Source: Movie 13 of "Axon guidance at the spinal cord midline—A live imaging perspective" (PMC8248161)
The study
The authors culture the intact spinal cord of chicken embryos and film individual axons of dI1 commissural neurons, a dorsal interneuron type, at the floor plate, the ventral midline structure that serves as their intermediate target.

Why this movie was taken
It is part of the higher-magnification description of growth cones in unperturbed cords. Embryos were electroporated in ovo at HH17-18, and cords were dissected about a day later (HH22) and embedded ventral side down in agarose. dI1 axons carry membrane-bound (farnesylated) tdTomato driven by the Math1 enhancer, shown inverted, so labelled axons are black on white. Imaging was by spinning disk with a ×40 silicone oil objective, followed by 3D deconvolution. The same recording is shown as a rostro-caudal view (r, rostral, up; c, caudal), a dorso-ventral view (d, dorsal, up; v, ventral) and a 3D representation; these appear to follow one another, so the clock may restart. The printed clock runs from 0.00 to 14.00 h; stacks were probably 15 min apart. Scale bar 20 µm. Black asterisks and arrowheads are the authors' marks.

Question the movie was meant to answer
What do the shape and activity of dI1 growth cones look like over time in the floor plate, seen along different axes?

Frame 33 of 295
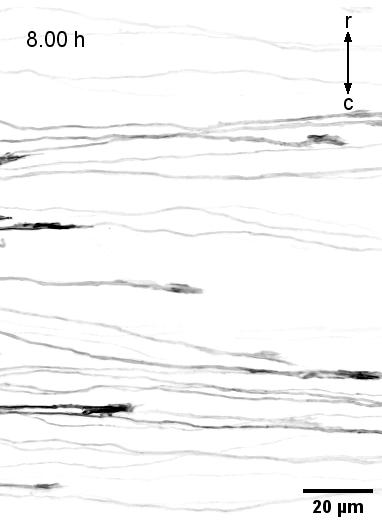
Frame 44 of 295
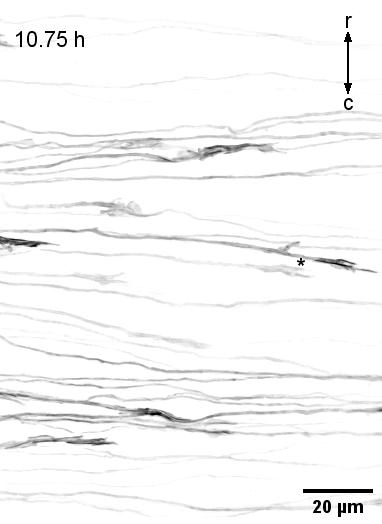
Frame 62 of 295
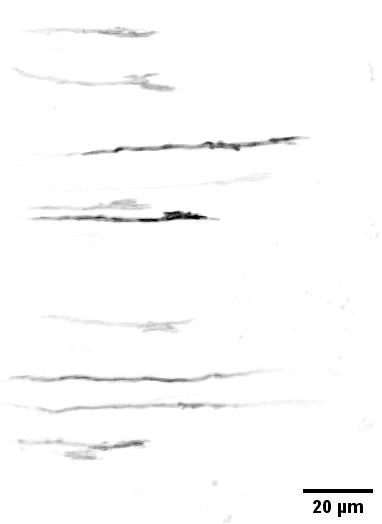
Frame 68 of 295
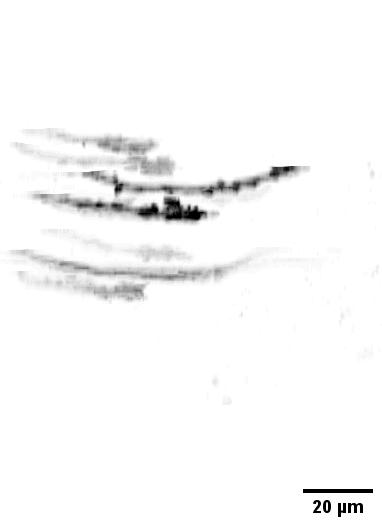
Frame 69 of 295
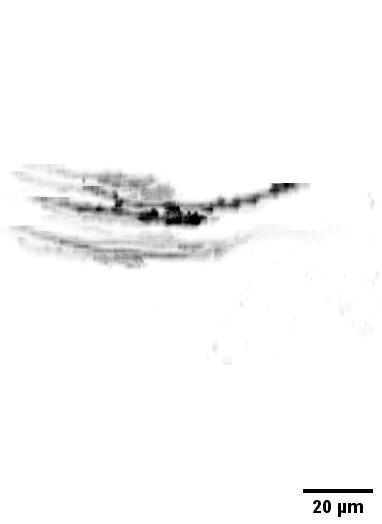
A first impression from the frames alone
A small hollow ring persists on the axon behind a stalled growth cone for about two hours. Seen: at 11.50, 12.50 and 13.50 h a ring-like swelling about 3-4 µm across, with a pale centre, sits just behind the splayed fingers of the faint cone that barely advances. It stays nearly in place or slips slightly backward. The notes mention only a larger hollow bulb on this cone at 14.00 h. Because the reporter marks membrane, a ring would fit a vacuole-like swelling, a varicosity seen as an outline, or the axon splitting and rejoining around an obstacle. Inference: the ring may mark early failure of transport or membrane retrieval, or a physical snag that holds the cone.

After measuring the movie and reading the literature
Hollow membrane rings behind growth cones
A small hollow membrane ring appeared behind one midline-crossing growth cone as it stopped, but of the three rings I could tie to a followed growth cone, two belonged to cones that kept advancing, so a ring need not mean that the axon is failing.

What could not be tested comes first. These files hold one membrane colour as projections, so what the ring contains, and whether it lies inside or outside the axon, cannot be decided. I did not count rings per axon, correct for drift, or open Movie 23.

The first reader saw the ring correctly. It sits on a faint dI1 axon behind its splayed growth cone, is missing in five frames up to 11.25 h, and is present in all 11 frames from 11.5 h to the end. Its rim exceeds both centre and outside, it measures about 2.3-3.4 by 1.7-2.3 µm, and it slips back about 2 µm and then stays within about 2 µm. The centre is less clear in the first frames.

The ring appeared while the cone was split in two. The front had advanced about 11 µm/h in the hour before, then gained 2 µm net over 2.5 h, with small swings. Ring and slowing begin together within the 15 min sampling, so the ring gave no visible warning. At 14 h a larger hollow bulb replaces much of the cone. This one axon therefore does fit the reader's idea of failure.

The 3D rotation falls at 11.5 h, and the outline stays rounded at several tilts. That favours a shell over a loop, but planes 1.5 µm apart and noisy fits leave it unproven.

Do rings also occur on advancing axons? Three rings could be tied to a followed cone, and two of those cones advanced. In Movie 9 a ring is first seen in a cone at 13.25 h, moves a few µm with it, then stays while the cone runs on. It shrinks from 2.9 to 1.7 µm by 17.5 h. In Movie 16 a ring lies behind a cone that travels about 42 µm in 1.25 h; that ring appears to move forward about 6 µm and loses its hollow look by 15.5 h. A further Movie 9 ring lasts hours but its owner is uncertain. So a ring does not require a stall. With three cases, I cannot say that the two are unrelated, or that rings are equally common on healthy axons.

My best reading is a large vacuole or dilation made during growth-cone remodelling. Cultured spinal growth cones contain stationary vacuoles with a lumen, and bulk retrieval rises with faster extension. The objects here are larger and longer-lived. In Movie 9 they sit on the flank, so blebs or shed vesicles remain possible.

The passages I read in the source paper do not mention rings, and Figures 9 and 10 do not mark them. What is left as new is the in-tissue, hours-long record. Fluid-phase dextran with a cytoplasmic reporter, and a count per axon, would settle it.

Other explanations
1. Plasma-membrane bleb, or a vesicle pinched off and stuck to the shaft (about 20%). For: both Movie 9 rings sit on the flank of the axon, apparently outside it. Against for the main movie: the ring is mostly centred on the axon and spindle-shaped at 14 h. Not resolved.
2. Axon splitting and rejoining around an obstacle such as a floor-plate foot (about 8%). For: the cone is split at 11.25-11.5 h, and the paper describes basal feet between split branches in Movie 23, which I did not open. Against: near-circular closed outline, outline kept at several tilts, shrinking flank-mounted rings in Movie 9. With 1.5 µm planes and noisy fits the tilt test only favours a shell.
3. Early transport failure or degeneration (about 9%). For: in the main movie, 1 of 1 ring-bearing cone stalls as the ring appears, the axon is faint, and a 7 µm bulb follows. Against: the ring is not seen before the slowing, and 2 of 3 ring-bearing followed cones advance. Two of three is a small count: it shows rings do not require a stall, not that the two are unrelated.
4. Another object at a different depth, or a processing artefact (about 3%). Against: 11 of 11 frames, continuity with the axon, movement with it in rotation, and solid beads on neighbours stay solid.

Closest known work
Nearest: PMC3337222 (opened): stationary vacuoles with a visible lumen, 0.5-1.25 µm, in the central domain of growth cones of cultured spinal neurons, in 85% of cones; bulk retrieval correlates with substrate-dependent outgrowth. Same: hollow, compatible with growth. Differs: culture, dye-defined, smaller, assayed over seconds to minutes. Left as new: rings of 1-3 µm left behind cones in an intact cord, two of them lasting hours while cones moved on or away, with identity unproven.
PMC10565356 (opened at passages): netrin/UNC5 macropinocytosis with collapse of cerebellar growth cones; its introduction cites ephrin-A2, Shh and Slit2 as inducing macropinocytosis in DRG, retinal and commissural growth cones. Differs: repulsion and collapse, no intact midline.
Not opened, leads only: PMC2629561, PMC11900186 and PMC7617726.

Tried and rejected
Ring preceding the stall: not supported, first seen as the front slows. Dorso-ventral view as a depth test: ring hidden in the bundle. Rotation as proof of a sphere: inconclusive, fits scatter. Strictly fixed position: rejected for Movie 16 and for the first half hour in Movie 9. A round body at 13.5 h on another axon (frame 55) and a pale bulge on a moving cone at 9.75 h last one frame each; not counted. Movie 25 ring-like body at 35.5 h: a different structure moving across the axons. Poor ring fits not used: Movie 16 from 15.5 h, Movie 9 at 6.0 h and after 8.5 h. No frequency count.

